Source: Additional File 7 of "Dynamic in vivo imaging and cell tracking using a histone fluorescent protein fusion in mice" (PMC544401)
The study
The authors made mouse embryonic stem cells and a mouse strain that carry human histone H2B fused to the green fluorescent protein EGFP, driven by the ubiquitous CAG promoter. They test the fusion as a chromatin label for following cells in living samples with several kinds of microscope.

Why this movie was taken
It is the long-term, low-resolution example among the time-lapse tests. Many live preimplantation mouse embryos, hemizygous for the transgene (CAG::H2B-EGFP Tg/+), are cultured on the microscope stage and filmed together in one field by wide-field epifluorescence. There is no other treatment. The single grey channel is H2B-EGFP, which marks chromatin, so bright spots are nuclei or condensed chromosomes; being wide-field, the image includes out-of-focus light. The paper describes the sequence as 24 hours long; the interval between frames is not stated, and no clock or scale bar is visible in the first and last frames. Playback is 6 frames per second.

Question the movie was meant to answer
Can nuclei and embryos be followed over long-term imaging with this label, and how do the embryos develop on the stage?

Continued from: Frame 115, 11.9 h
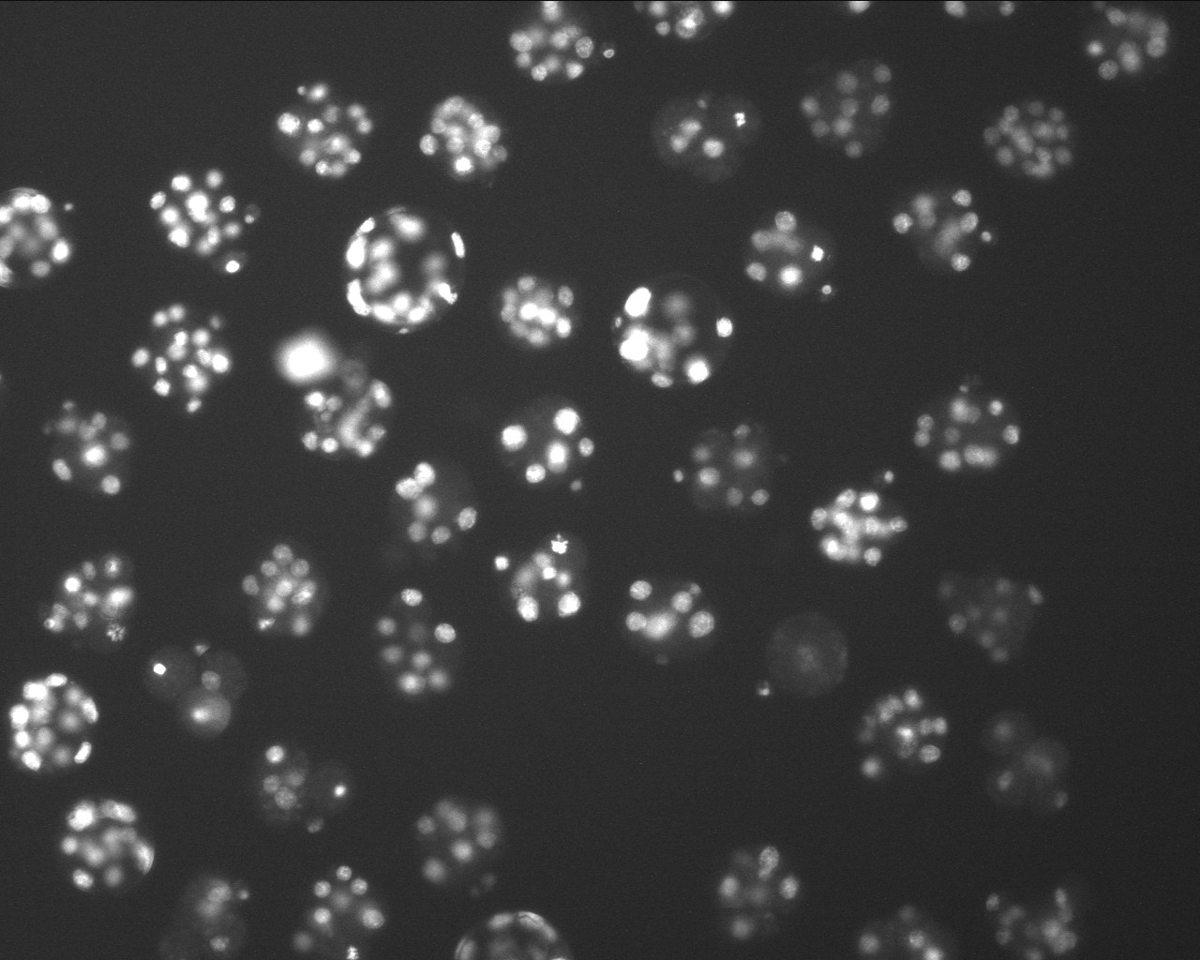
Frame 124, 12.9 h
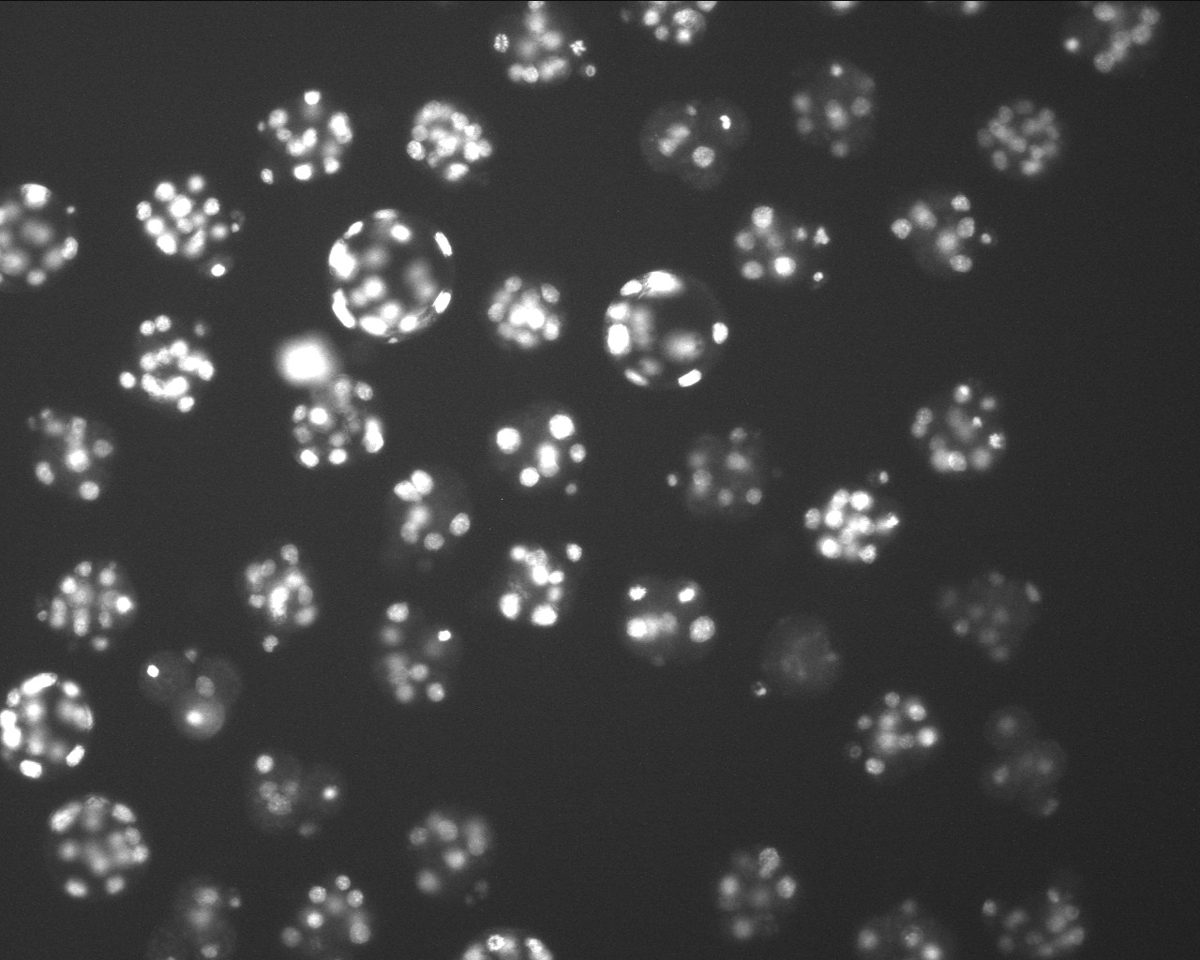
The second blastocyst keeps inflating. Its nuclei, still partly heaped to one side at 11.9 h, now mostly lie as flattened bodies along a rim that has widened by about 7% around a dark cavity. This fits continued fluid accumulation stretching the outer, probably trophectoderm, cells. The first blastocyst also enlarges. The lower-left embryo's flattened rim nuclei strengthen the case for cavitation there.

Cavitation and division overlap: the lower-edge embryo, probably a blastocyst, shows a ragged, ring-like chromatin figure by 12.9 h, suggesting prometaphase. Elsewhere, a nucleus below centre-left that was round at 11.9 h is ragged at 12.6 h and compact by 12.9 h, consistent with chromosomes congressing toward a plate. Two cells in an uppermost embryo form ragged clumps late and nearly together. In the large-nucleus embryo, the star-like clump parts into two compact bodies at about 12.2 h, which move away from each other and round up, as expected of anaphase and nuclear reformation. A neighbouring large-nucleus embryo then condenses chromatin in two cells by 12.9 h.

The three-lobed embryo's compact body stays unchanged, favouring pyknosis. The diffuse embryo remains without distinct nuclei.

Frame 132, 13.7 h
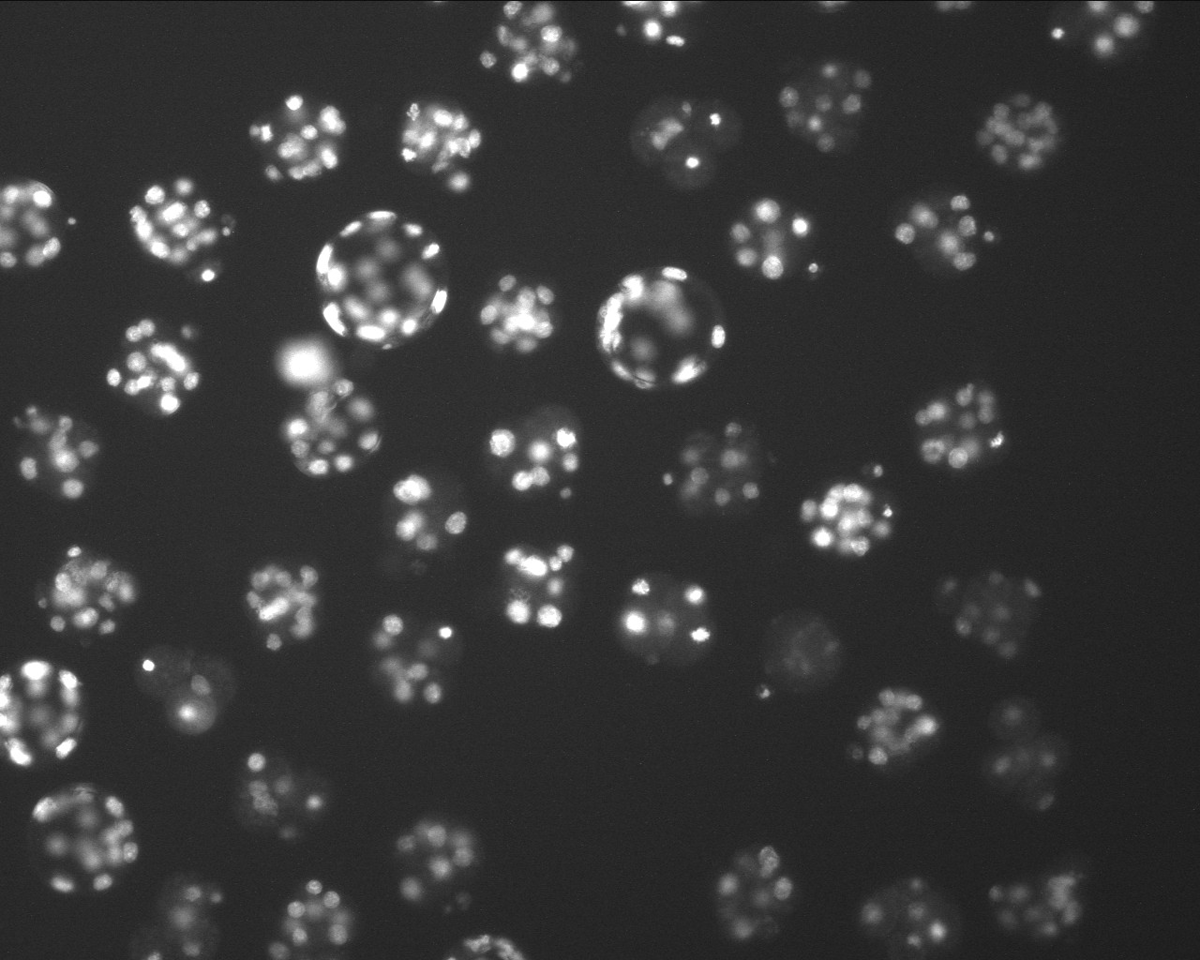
Blastocysts keep dividing in their outer wall while holding their cavities. In the one nearest the saturated mass, a flattened rim nucleus becomes speckled at 13.0 h and ragged by 13.2 h. It stays condensed until 13.6 h, then is replaced by a smaller, smoother body at 13.7 h. A probable trophectoderm cell has therefore passed through mitosis, although its sister is not clear. This blastocyst widens slightly, consistent with continued fluid uptake. The lower-left embryo's rim nuclei spread around a broader dim interior, suggesting its cavity is growing too.

The uppermost embryo's two ragged clumps give way to more, smaller nuclei, so both cells probably divided within about 0.8 h. Slower embryos are entering mitosis: in a lobed embryo near the top, a round nucleus becomes ring-like at 13.0 h and stays compact from about 13.3 h, fitting prometaphase then metaphase, though pyknosis is possible. In the second large-nucleus embryo, where two cells were already condensed, another nucleus is speckled at 13.4 h and compact by 13.7 h. The diffuse embryo is unchanged.

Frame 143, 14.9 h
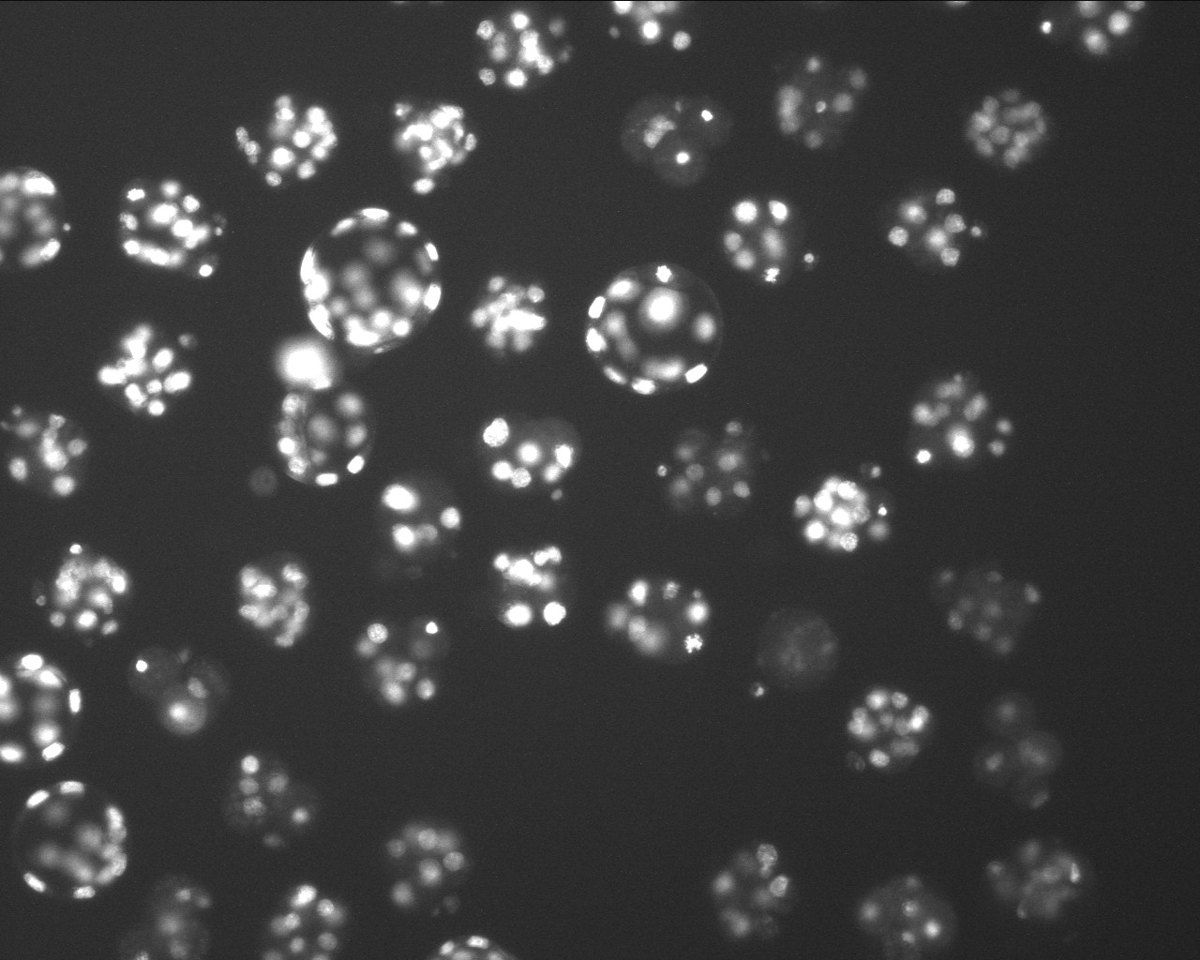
Another embryo, just below the saturated mass, is probably starting to cavitate. Its nuclei, loosely packed at 13.7 h, move apart over about an hour. By 14.9 h some lie flattened along its lower rim, with a dim space beside a rounder central nucleus, as expected if fluid is collecting beneath an outer epithelium. The two bright blastocysts widen slightly and the lower-left one shows a clearer rim, so pumping seems to be outpacing leakage.

In the second blastocyst, a broad bright mass becomes distinct as the rim nuclei space out. It could be inner cell mass seen out of focus, but rotation prevents a firm assignment. A wall nucleus there is ragged from about 14.6 h and still so at 14.9 h, so wall cells are probably still dividing.

The second large-nucleus embryo gains nuclei, showing roughly eight bodies by 14.5 h. Its cell that condensed by 13.7 h still holds star-like chromatin at 14.7 h without anaphase, a slow prometaphase beside the faster mitoses seen elsewhere. The lobed upper embryo's compact body has now persisted about 1.6 h, so mitotic arrest or pyknosis is likelier than normal metaphase. The diffuse embryo is unchanged.

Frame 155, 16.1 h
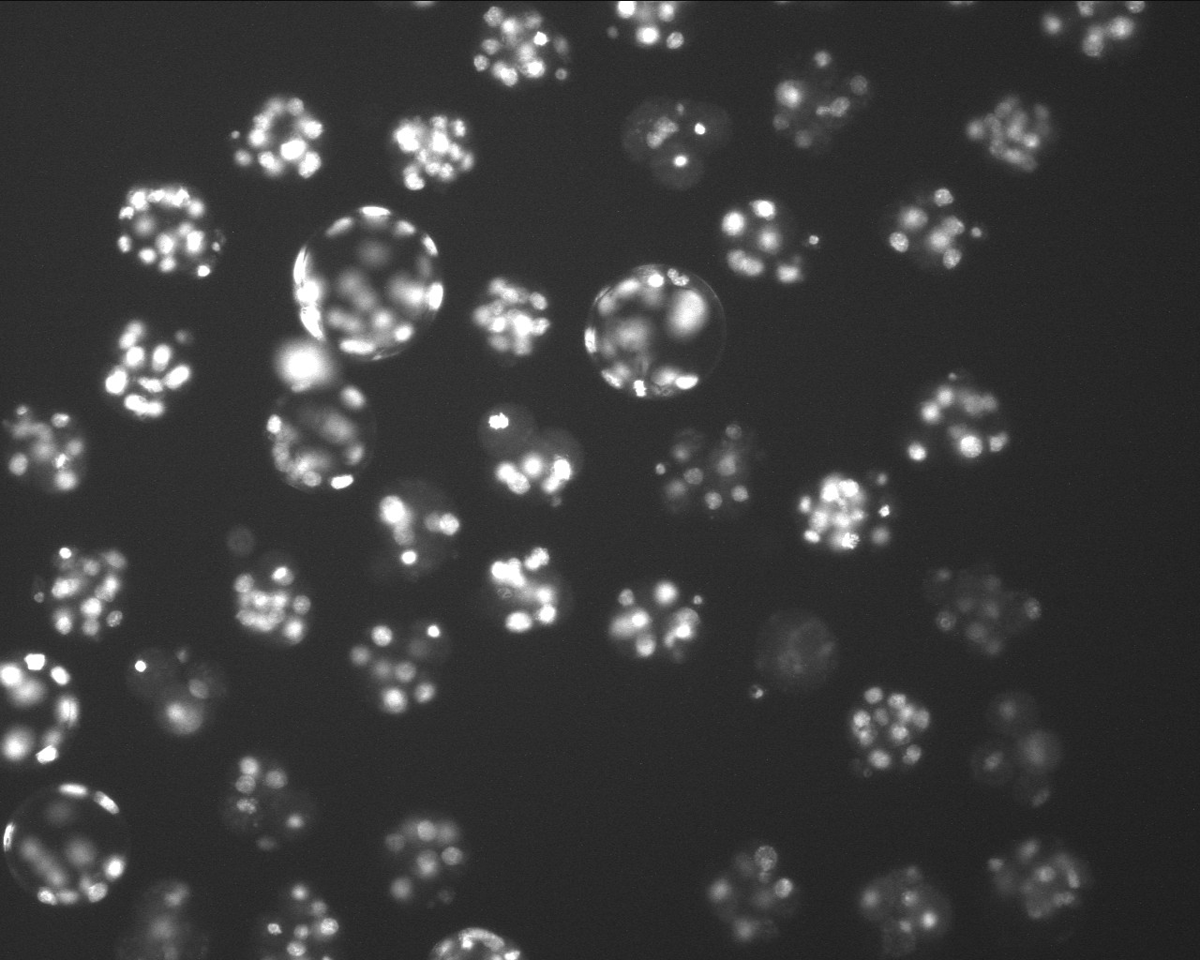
Fluid accumulation now dominates the leading embryos. The lower-left blastocyst and the first bright one each widen by roughly 6%, the second hardly at all, and rim nuclei stretch around clearer cavities. The embryo below the saturated mass also expands, with a clearer dim interior, strengthening the case for cavitation.

The second blastocyst divides a wall cell without losing its cavity. Its ragged rim figure parts into two compact bodies at about 15.4 h, one at the rim and one further in; the inner one swells and returns toward the rim by 15.9 h. This fits an oblique anaphase with both daughters staying in the epithelium. A second wall nucleus condenses by 15.7 h. The broad bright mass moves from centre to rim beside a dark cavity, fitting rotation, but its identity as inner cell mass remains provisional.

Two upper-left embryos show nuclei ringed around a dim centre, possibly early cavitation. Their neighbour at the left edge drifted out of view by 15.5 h.

In a slower embryo near the centre, a large speckled nucleus becomes ragged at 15.1 h, then stays compact and ends bar-like, consistent with prometaphase to metaphase; its cell bulges outward, probably mitotic rounding. The large-nucleus embryo's star-like figure gives way to rounder nuclei. The lobed upper embryo's compact body persists after about 2.8 h, favouring arrest or pyknosis.

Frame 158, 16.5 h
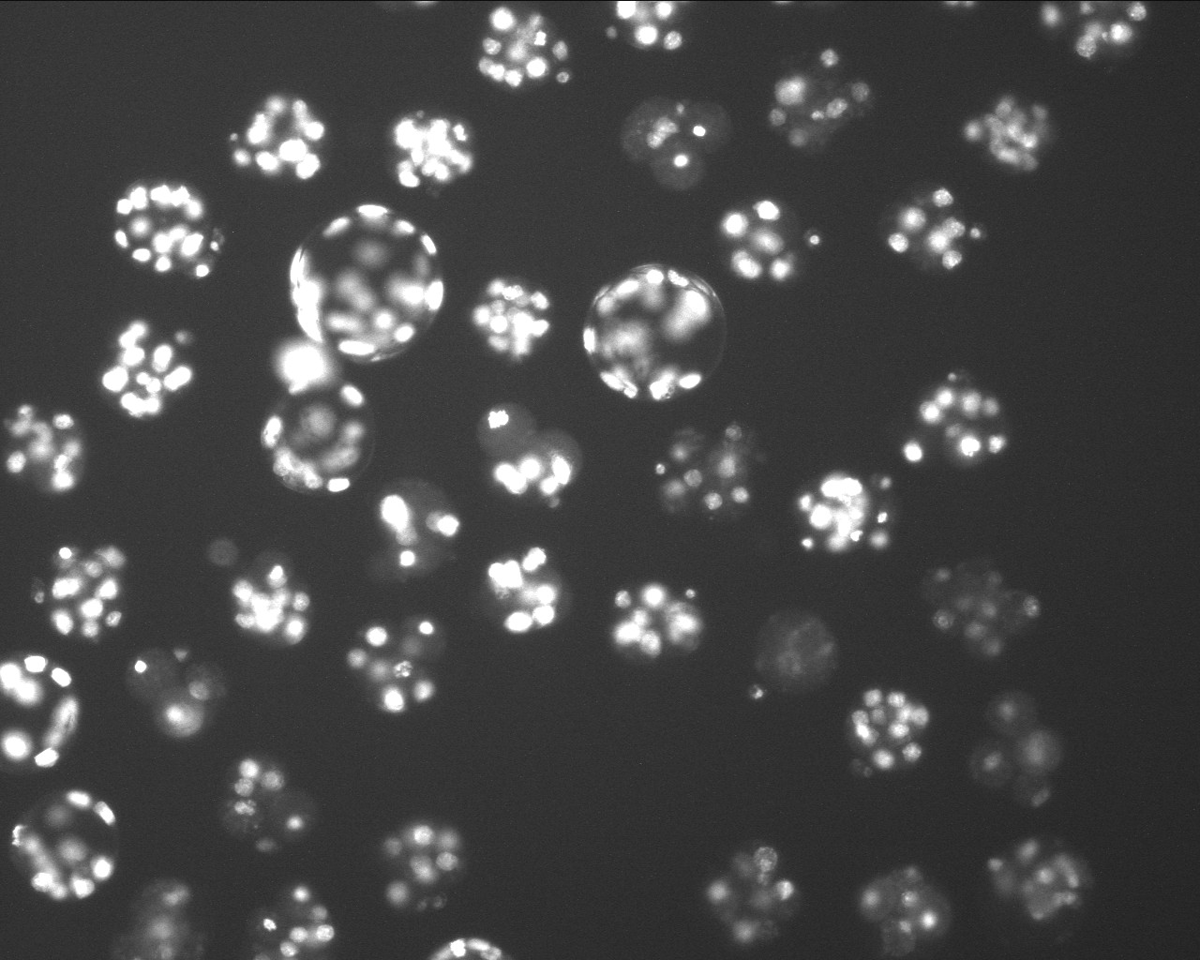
The lower-left blastocyst, after hours of expansion, partly contracts. It holds its size until about 16.3 h, then narrows by roughly a tenth or more in about 0.2 h, and its nuclei draw closer together. Cavity fluid has probably leaked through a transiently opened junction, or contracting wall cells have squeezed it out; loss is much faster than the pumping that filled it. A flattened rim nucleus becomes ragged as the embryo shrinks, consistent with mitotic entry. In other work, rounding of dividing trophectoderm cells can weaken junctions and trigger collapse, but one coincidence cannot prove that here. The two large bright blastocysts keep their size.

In a nearby cleaving embryo, a round nucleus turns speckled by 16.3 h and ragged by 16.5 h, fitting prophase to prometaphase. The bulging cell's chromatin stays compact without anaphase, and the lobed upper embryo's compact bodies persist. The whole field brightens together, so this is not new H2B-EGFP expression.

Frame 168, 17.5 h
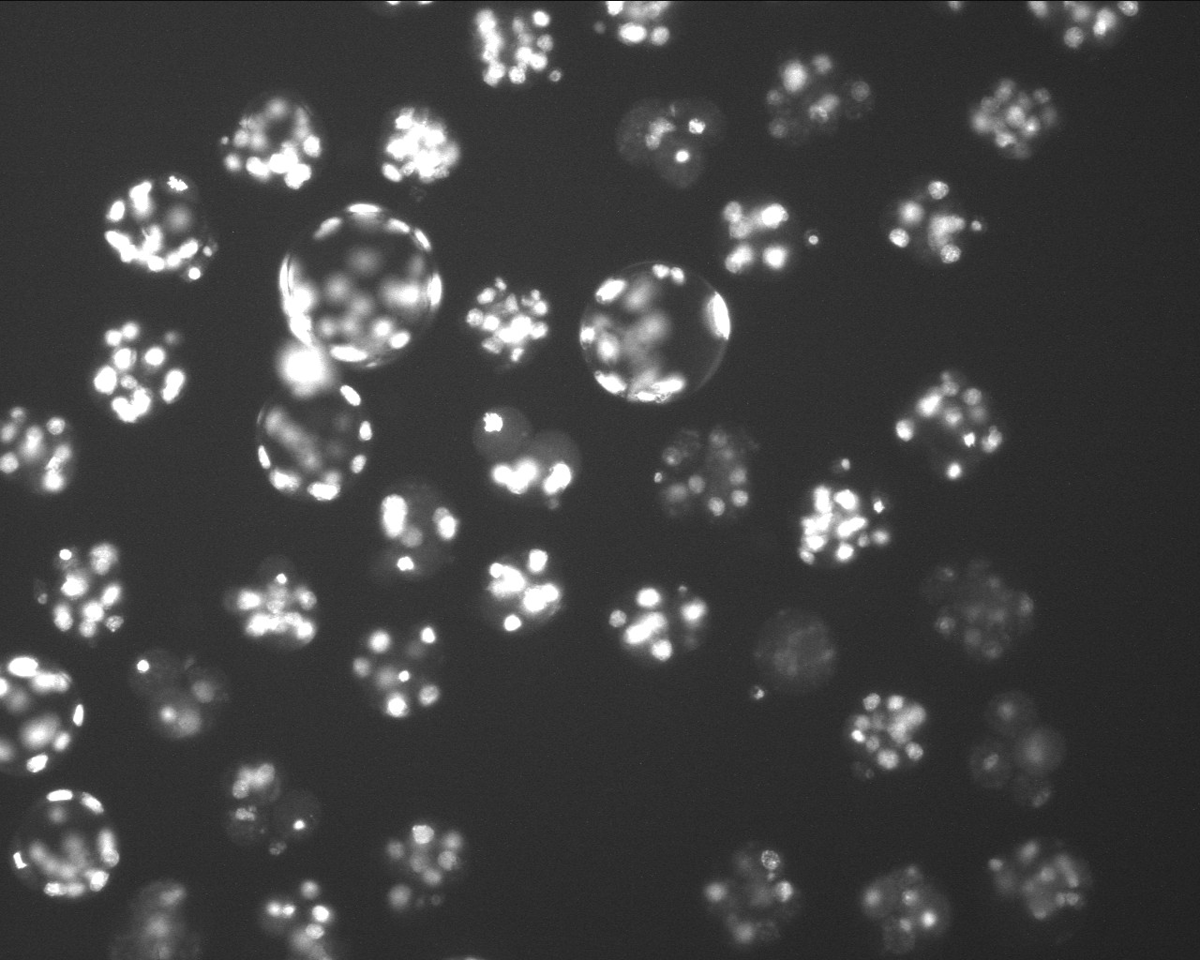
Fluid pumping still dominates the leading embryos: the large blastocysts widen by roughly 4% and 7%, and the one below the saturated mass shows flatter rim nuclei around a clearer cavity, confirming that it cavitated. The lower-left blastocyst regains a little width after its contraction, so its wall has probably resealed and resumed pumping. It does so while the figure that condensed in its wall stays compact without anaphase, so a condensed wall cell does not by itself keep the epithelium open. The far upper-left embryo has spread, with nuclei flattening along its rim around a dim space, supporting early cavitation.

In the second blastocyst, the broad mass at the upper rim sharpens into an elongated wall nucleus, so my provisional inner cell mass was more likely an out-of-focus trophectoderm nucleus, at least in part.

Cleavage continues in slower embryos. Several cells of the small embryo between the large blastocysts form compact or ragged figures from about 17.0 h, suggesting clustered mitoses. Below it, a nucleus speckled at 17.3 h is compact by 17.5 h, fitting rapid condensation. The bulging cell's chromatin stays clumped without anaphase, and a second blastomere in that embryo has held compact chromatin in hazy cytoplasm since about 13.5 h, making mitotic arrest likelier in both. The diffuse embryo is unchanged.

